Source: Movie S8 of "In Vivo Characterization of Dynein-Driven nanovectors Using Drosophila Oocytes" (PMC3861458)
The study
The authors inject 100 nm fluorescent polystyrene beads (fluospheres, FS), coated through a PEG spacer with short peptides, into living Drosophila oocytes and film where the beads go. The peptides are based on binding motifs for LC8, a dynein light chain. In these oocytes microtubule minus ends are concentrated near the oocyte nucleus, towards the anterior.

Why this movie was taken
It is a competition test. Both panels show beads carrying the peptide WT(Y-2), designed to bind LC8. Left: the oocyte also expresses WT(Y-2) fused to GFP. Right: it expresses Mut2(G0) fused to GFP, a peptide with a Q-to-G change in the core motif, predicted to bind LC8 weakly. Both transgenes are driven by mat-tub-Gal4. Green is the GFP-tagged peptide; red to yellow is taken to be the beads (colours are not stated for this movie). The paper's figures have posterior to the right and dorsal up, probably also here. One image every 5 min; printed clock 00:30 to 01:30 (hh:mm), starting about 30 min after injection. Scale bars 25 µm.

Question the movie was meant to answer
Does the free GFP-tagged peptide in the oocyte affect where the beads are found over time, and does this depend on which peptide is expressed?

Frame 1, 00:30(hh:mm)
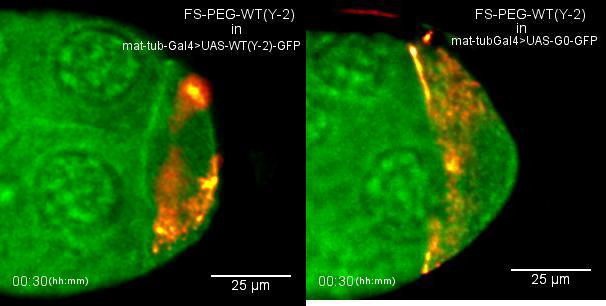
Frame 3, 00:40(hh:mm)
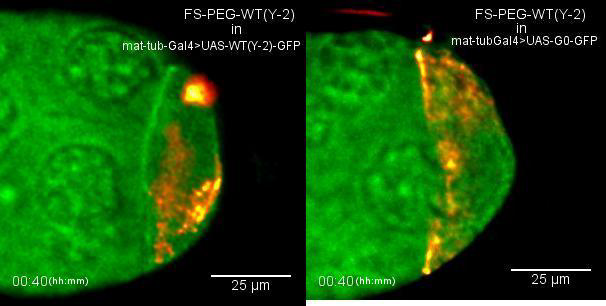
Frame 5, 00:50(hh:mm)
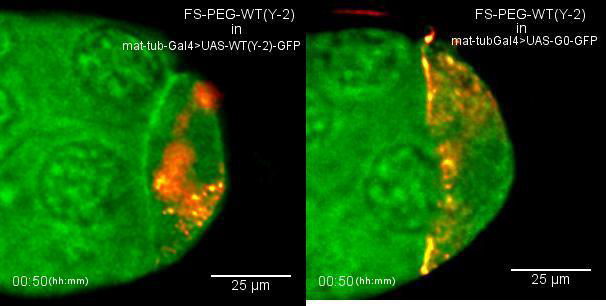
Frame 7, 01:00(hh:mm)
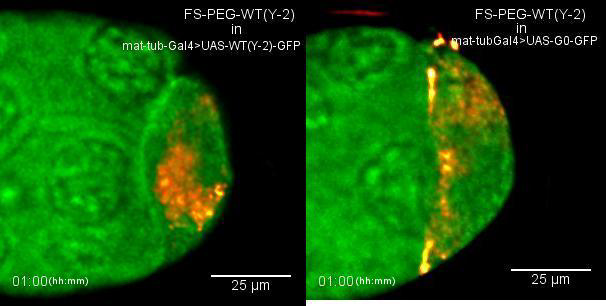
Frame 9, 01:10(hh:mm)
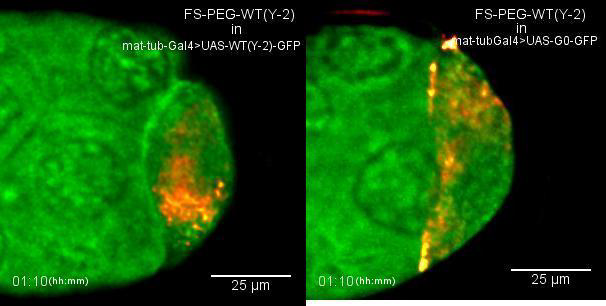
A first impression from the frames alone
The ventral border corner holds beads for an hour with Mut2(G0)-GFP but empties within about 20 min with WT(Y-2)-GFP. Frames: with Mut2(G0)-GFP a bright bead line persists at the ventral corner from 00:40 to 01:30 while the middle and dorsal parts fluctuate. With WT(Y-2)-GFP, beads touch the matching corner at 00:30, form a bright clump at 00:35, and are almost gone by 00:50. Known: dynein cargo is expected near minus ends. Inference: the corner may be rich in minus ends or anchors, and losing beads that already touched it suggests weak holding. This tests retention better than the overall pattern, which already differed at 00:30. The injection deposit lies at the opposite, dorsal corner, so it does not easily explain the ventral line. One oocyte per condition and drifting focus limit this.

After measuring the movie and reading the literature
Beads leave one oocyte corner, stay in another
In one fly egg cell dynein-targeted beads stay for an hour at the lower front corner, and in one other they leave within about 20 minutes, but with one cell each, no sign of attachment before the loss and a changing view of the second cell, the movie cannot tell weak holding from passive movement.

What this movie cannot do comes first. It has one oocyte per transgene, one image per 5 min, no z-stack and no way to tell bound from free beads, so residence at the corner cannot be tested. None of the five other movies opened has a GFP competitor.

What is seen is clear. In the one Mut2(G0)-GFP oocyte, bead signal within 7.8 µm of the ventral front corner stays at 120-143 in 13 of 13 frames, and the bright border line lengthens from 2 to 10-14 µm. In the one WT(Y-2)-GFP oocyte the same measure rises to 80 at 00:40 and falls to 18 at 00:50 and 7 at 00:55; moving the hand-marked corner by 4 px does not remove this.

The lasting line is most likely the ordinary pattern of these beads when nothing competes for LC8. It reaches the ventral corner in Fig 2f, 3a and 3d, a minus-end marker labels both corners in Fig S2a, and Fig 4b appears to show the same oocyte. It is not universal: in S4, with the same beads and no competitor, beads are held at the nucleus and mid border but not ventrally, while S3 has a faint ventral line that strengthens.

The cause of the emptying is open. I favour an unbound arm of the bead cloud leaving the corner, because this oocyte never forms a border line, much of the cloud sits 3-8 µm behind the border, and mid-oocyte signal rises as the corner empties. Two of my own tests went against a stronger version. Optical flow, which recovered a control shift, finds clear dorsal movement in only one of nine intervals. And the ventral end in S4, once drift is corrected, falls about two-fold to the oocyte average rather than emptying. A change in shape or section contributes over the hour: the dorsal blob fades from 78 to 3, total red falls about 20% and the corner moves by about 6 µm. It is not a full answer either, since the corner is still in view and in-plane drift is small when most beads leave.

Weaker holding by LC8 competition remains possible. The paper already reports the larger contrast, 76.4% of 35 versus 21.5% of 32 oocytes localised, and failed delivery explains it equally well. Stable corner anchoring of dynein cargo is known for bicoid mRNA, and minus-end foci on the anterior/lateral cortex are known. What is left as new is one corner's time course in one pair of oocytes.

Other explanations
1. Free WT(Y-2) peptide weakens holding at the corner (first reader). For: right direction; the paper shows lost localisation in a larger sample (21.5% of 32 versus 76.4% of 35). Against: no bound state seen before loss; failed delivery explains the same result; 1 oocyte. About 0.15. 2. Focus or section change as the main cause. For: blob fades, new nurse region, total red -20%, incoherent optical flow. Against: mid-oocyte red rises as the corner empties; corner in view, in-plane drift small at 00:40-00:50. About 0.25 as main cause, higher as contributor. 3. Directed transport away from the corner. Against: beads end as a ventral-central mass, not at the nucleus. About 0.05. 4. Right-hand line is residue outside the oocyte. Against: on the border, lengthens, matches the figures. About 0.05 (concerns part a). 5. Saturation or scaling: 2-7% saturated; rejected.

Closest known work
Nearest: PMC3861458 (source, opened): same beads, peptides and competition; reports localised or not per oocyte. Left as new: only the time course of one corner in one oocyte pair. PMC5125753 (opened, passages): bicoid mRNA at the anterior/lateral corners is stably anchored at stage 9 (33% FRAP recovery in an hour); same place and lasting holding, but RNA, and measured; it cites static dynein anchoring of gurken mRNA. PMC4943857 (opened, passages): Shot/Patronin minus-end foci at the anterior/lateral cortex; no beads or LC8. PMC2980492 (abstract only): transport-trap of gurken. My 4 searches found no paper on LC8 peptides and corner retention.

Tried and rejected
My first claim that S4 shows the same emptying was cut back: the fixed box drifts with the oocyte, and tracked boxes fall only to the oocyte average. My claim that the cloud moves as a mass is not supported by optical flow and is now only an inference from the centroid. Border ridge detection fails ventrally because red beads also raise green; nurse-nucleus tracking in the left panel correlates down to 0.48. The outline notch measure failed in the right panel. Nurse-nucleus texture showed no clear focus trend in the left panel and a mild fall in the right (0.078 to 0.058). The right scale bar was not detected (a check caught the panel edge), so the left scale is used for both. S1, S5 and S7 were judged by eye.

